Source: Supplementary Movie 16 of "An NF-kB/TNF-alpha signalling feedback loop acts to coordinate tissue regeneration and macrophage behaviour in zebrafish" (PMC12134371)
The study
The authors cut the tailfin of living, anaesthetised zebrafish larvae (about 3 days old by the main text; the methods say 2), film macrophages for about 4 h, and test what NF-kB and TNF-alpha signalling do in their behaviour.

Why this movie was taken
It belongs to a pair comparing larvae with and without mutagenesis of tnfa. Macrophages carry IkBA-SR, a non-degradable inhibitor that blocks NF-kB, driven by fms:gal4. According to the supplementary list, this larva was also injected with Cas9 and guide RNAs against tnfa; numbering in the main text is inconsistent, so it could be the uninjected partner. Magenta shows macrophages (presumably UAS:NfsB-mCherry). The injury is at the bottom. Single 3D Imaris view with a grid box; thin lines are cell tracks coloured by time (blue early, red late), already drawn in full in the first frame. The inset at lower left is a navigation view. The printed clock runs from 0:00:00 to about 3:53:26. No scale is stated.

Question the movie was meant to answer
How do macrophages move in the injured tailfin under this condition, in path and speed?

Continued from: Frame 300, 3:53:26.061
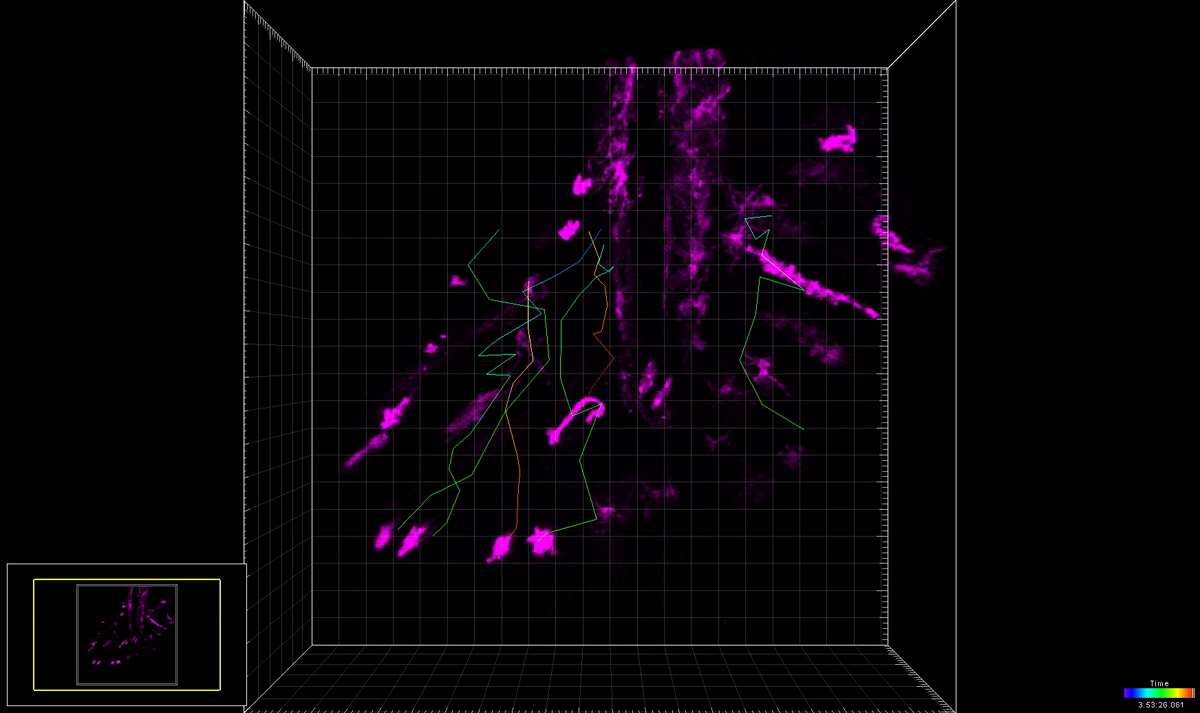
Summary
After tail amputation, wound cues draw macrophages from anterior tissue. Cells polarise, crawl, stall and choose new fronts, so recruitment proceeds in bouts. Here IkBA-SR should block NF-kB in these cells, and tnfa may also be mutated.

No recruitment was visible by 0:31. From about 0:42, cells were entering along both trunk flanks, and by 1:51 they were running and pausing independently. A sustained woundward phase around 2:00 brought three fin macrophages to a common line near the injured end by 2:22. They then mostly changed shape, shifting back and forth, probably probing locally. The other flank's lead cell vanished at 2:17, probably leaving the imaged depth.

A second wave crossed the fin from about 2:50. Two bodies travelled in file: the front one met the second cell by 3:34, whose signal then stayed nearly twice as large, and the rear one joined the line by 3:44. Four separate signals, probably five cells, held there at 3:53 while others still migrated. Trunk bands and oblique patches stayed put, so they are not the recruited cells. Contacts seen to resolve were temporary, with no visible engulfment or proven fusion.

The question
Macrophages take woundward but indirect paths, with reversals and pauses. The first fin leader netted about 14 grid squares in 100 minutes over a path of at least 19, whereas the cell that overtook the third covered about 12 net in 40 minutes. The fastest five-minute step was about three squares. Near the injured end, net movement fell below about one square per ten minutes.

The movie answers partly. Frames at 2:01, 2:22, 3:18 and 3:53 show paths and slowing clearly. Without a scale, absolute speed is unavailable, and updates every five minutes hide part of each path. The wound edge is not labelled, though faint tissue signal ends about one to three squares beyond the gathered cells. The genotype is uncertain, and neither NF-kB block nor tnfa loss is shown. In the partner movie, listed as not injected, several macrophages already line the injured end by 0:31 and about ten by the end, so recruitment here looks later and sparser. With one larva each and unknown delays after cutting, that cannot be assigned to tnfa loss.

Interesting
1. Macrophages gather on one flank only: all newly arrived cells at 3:53 lie there, whereas in the partner they string along the injured end. Wound cues or access routes may be uneven, or the other flank may be out of depth. The pattern is clear, its cause uncertain. Test with deeper stacks, an edge label and hydrogen peroxide imaging across several larvae.

2. Front-runners change from running to near-stationary from 2:22 onward, before the apparent end of the tissue. They may have reached a cue maximum, adhesive matrix or debris, but the second cell crept beyond the line, so a strict barrier is unlikely. I am fairly sure of the slowing, unsure of the reason. Test with wound-edge, matrix and phagocytosis reporters, or by re-wounding nearby.

3. Outer-fin macrophages repeatedly stretch along one oblique axis (3:26, 3:44, 3:53), usually within about ten degrees of the stationary bands on that flank. Fin fibres such as actinotrichia, along which fin mesenchyme migrates (PMC5805328), may guide them. Confidence is good for alignment, low for mechanism. Test by imaging collagen with macrophages and disrupting the fibres.

